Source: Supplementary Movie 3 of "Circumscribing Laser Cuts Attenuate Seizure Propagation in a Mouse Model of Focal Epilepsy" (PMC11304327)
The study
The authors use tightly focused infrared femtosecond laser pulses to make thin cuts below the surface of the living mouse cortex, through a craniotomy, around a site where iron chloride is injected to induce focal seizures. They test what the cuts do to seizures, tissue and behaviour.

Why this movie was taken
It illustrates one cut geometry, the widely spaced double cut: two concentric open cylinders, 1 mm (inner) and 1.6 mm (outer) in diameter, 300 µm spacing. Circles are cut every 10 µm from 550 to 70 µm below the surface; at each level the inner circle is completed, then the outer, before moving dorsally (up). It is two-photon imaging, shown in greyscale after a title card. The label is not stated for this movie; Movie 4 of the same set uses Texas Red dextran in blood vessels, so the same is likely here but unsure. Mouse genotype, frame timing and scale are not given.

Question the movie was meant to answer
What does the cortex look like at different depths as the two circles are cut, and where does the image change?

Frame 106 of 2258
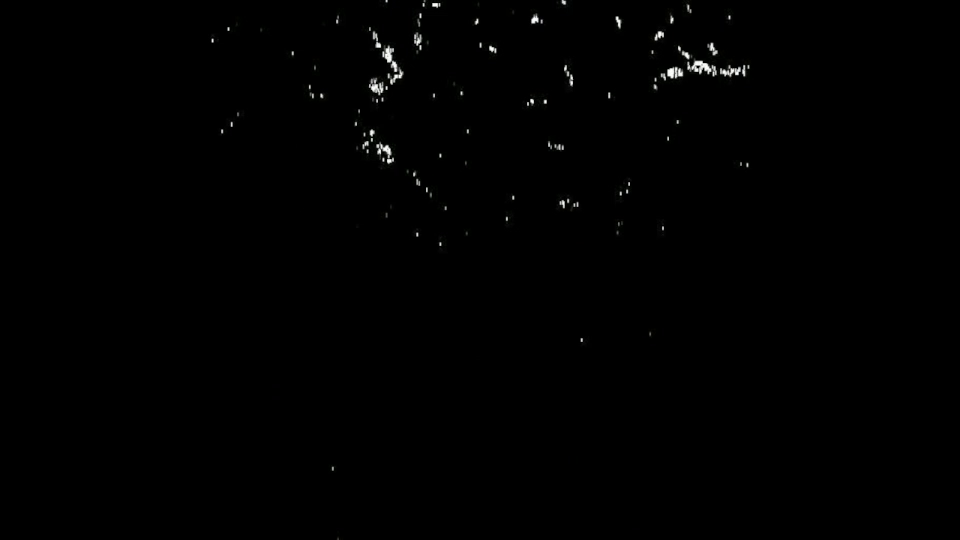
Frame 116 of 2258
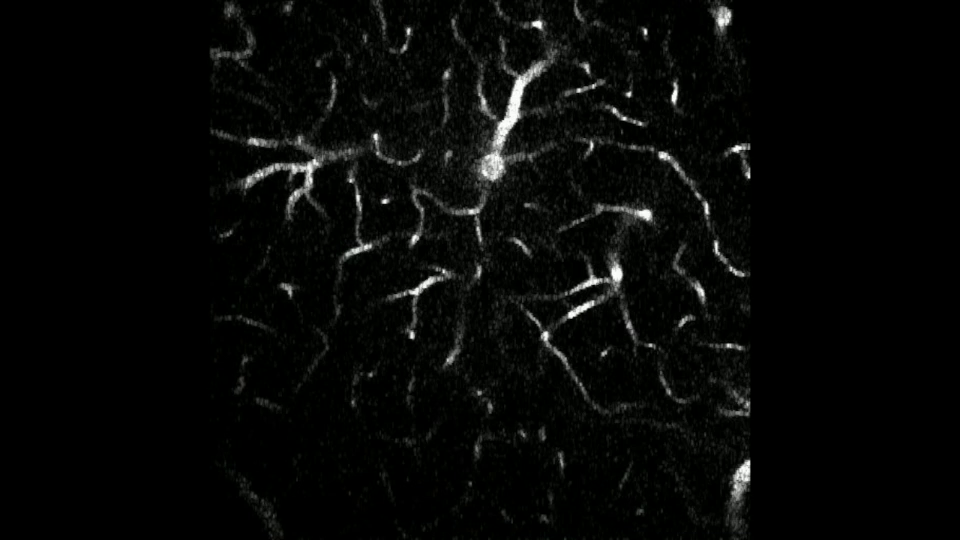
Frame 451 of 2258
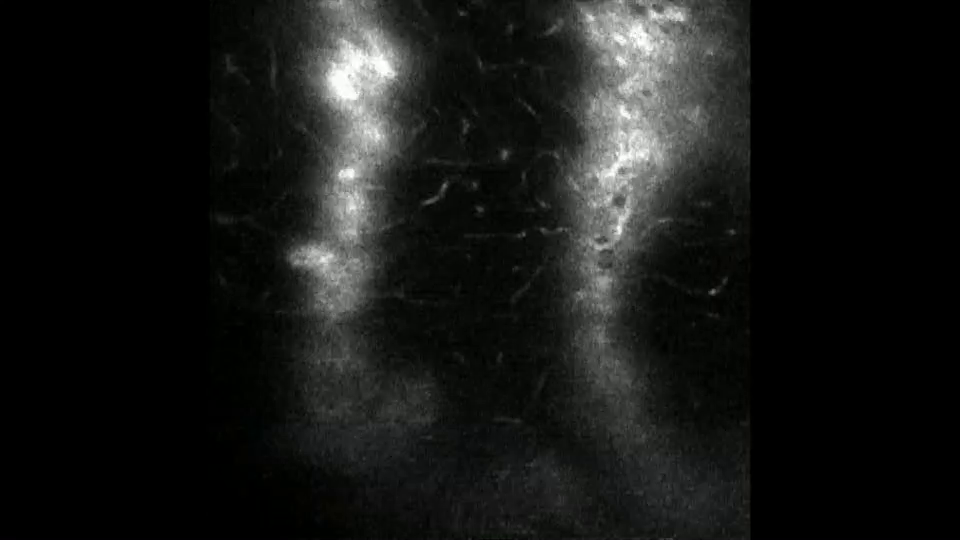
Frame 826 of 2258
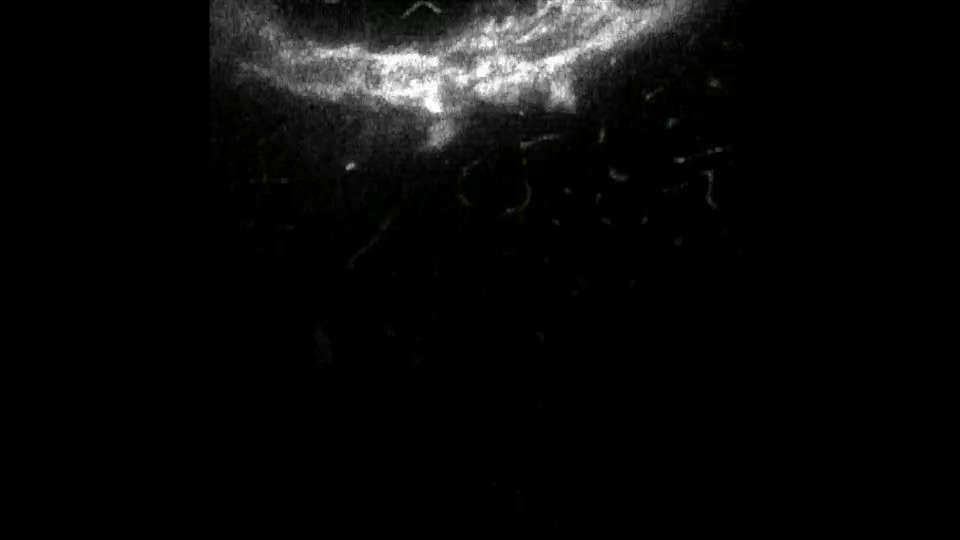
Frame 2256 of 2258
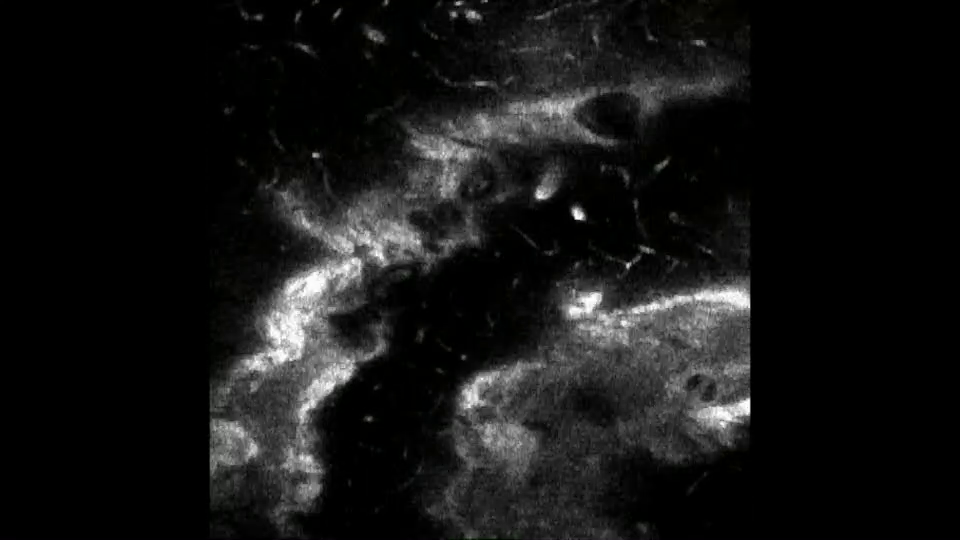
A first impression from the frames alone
Leaked plasma is often brightest at the band margins, with a dimmer lane along the middle. Seen: at frame 198 the inner band has bright edges and a greyer centre. Frames 584 and 713 show parallel bright rails with darker lanes between them. At frame 2256 the inner belt has a bright rim facing the ring and a duller interior. Simple dye diffusion from a central cut should be brightest in the middle. Inference: the dim lane could be packed red cells that exclude dye, with plasma pushed outward. In other work on single ruptured arterioles, plasma spread beyond a red-cell core (PMC3197572). It could also be a fluid or gas gap, clot, or dye bleached by repeated passes. If it is the real lesion, the lane would be closer to the true cut width than the bright band is. Scanning during stage motion distorts these frames, so some of the rails could be duplicated edges.

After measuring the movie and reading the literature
Fresh laser cuts often show dim, hole-filled centres
In still views the dye leaking around a laser cut in mouse cortex was often brighter along its sides than in its middle (45 of 49 views in one movie, but only 9 of 34 in the movie under study), and in one still stretch three dark round holes in the dim middle appeared to shrink over seconds, as gas bubbles might.

When a focused laser cuts living cortex, broken capillaries leak dyed plasma into a bright band. The first reader saw bands brighter at the sides than in the middle and suggested packed red cells.

What could not be tested comes first. Nothing here labels red cells or detects gas, so the cause of the dim lane is inferred. The pictures in supplementary Figs S1 and S2, which show fresh cuts, could not be seen.

The pattern is real but uneven. The reader's frames 198, 584 and 713 were sheared by stage motion, so I used the pauses between depth levels. In the main movie only 9 of 34 still views pass a strict whole-band test. The deepest have a single central peak; the upper half shows two rails with an average dip of about 7%, and more views have rails locally. In the single-cut movie 45 of 49 pass. In the other two movies it was judged only by eye, and many inner bands of the close double cut look single-peaked. Rails therefore do not vanish when the stage stops, but they are not a constant feature.

The lane contains round dark holes, often in file. In one still stretch of the single-cut movie, 3 of 3 holes look smaller after about 50 frames, and the lane at two sites brightens roughly threefold. This resembles bubbles shrinking as dye refills a slit. Yet only one hole gave a usable width series (about 80 to 66 um); the other two series jump. The view drifted slightly, its correlation fell, the weaker rail at one site also rose, and the whole image brightened by about 12%. Focus change could explain part of this. It is one event in one movie.

Packed red cells stay open, especially for the grey chambers in the main movie. Arteriole rupture gives just such a dye-excluding core (PMC3197572), and the source reports bleeding at the cut. The source also states that a small cavitation bubble forms and gives a 55 um acute width, while its Fig 6A border panel shows a uniform band. I favour a gas- and fluid-holding cavity at about 60%, probably mixed with blood.

What remains beyond the nearest opened paper is modest: a line-shaped dim lane with round holes in these four movies, and one possible shrinkage event. The practical caution is that the bright band need not show where the cut edge lies. A still time-series with reflected light and labelled red cells would decide.

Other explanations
Packed red cells excluding dye (first reader's choice), about 27% as main cause and a likely contributor. FOR: PMC3197572 shows a dark red-cell core inside plasma after arteriole rupture with the same dye; the source reports red-cell bleeding at the cut; grey chambers in main (2081, 2205) fit it. AGAINST: sharp round holes in file, an inner bright ring and apparent shrinkage fit poorly. Not tested directly.
Clot or tissue debris: about 5%; compatible with grey lanes, not with round holes.
Stage-motion duplicates: about 3% as general cause; rails persist in still views, but part of 584 and 713 is motion.
Bleaching along the cut: about 3%; it would not make round holes, and the centre brightened while scanned.
Saturation or display scaling: about 2%.
Focus drift as the cause of the shrinkage (not of the lane): not excluded.

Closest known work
Nearest opened paper: PMC3197572 (keyword passages). Same: dye-excluding dark centre with bright plasma around it, 70 kDa Texas Red dextran, femtosecond injury in mouse cortex. Differs: one ruptured arteriole, a disc not a line, and the core is identified as packed red cells. What is left as new: only a line-shaped dim lane with round holes in continuous cuts, and one possible instance of hole shrinkage. 
PMC11304327 (source, opened in passages): states a cavitation bubble; no lane described in what I read. 
PMC9643501 (search opening only): long-lasting femtosecond gas bubbles in culture medium; not brain. 
PMC9708667 (search opening only): sub-surface ultrafast ablation voids in vocal fold. 
Nguyen 2011 and Nagappan 2018, the earlier cortical-cut papers cited by the source, were not found in the search and not read; either may already describe this.

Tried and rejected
Main-movie circle fit for scale (0.77 um/px): inconsistent with the 300 um ring gap. Round-hole detector: missed known large holes, so its counts are not a rate. Automatic hole widths: two of three holes jump and do not support shrinkage as numbers. Single moving frames: replaced by pauses. Lane equals true cut width: not testable; rail spacing about 45 um in main is near the reported 55 um, but about 90 um in the single cut goes against it.

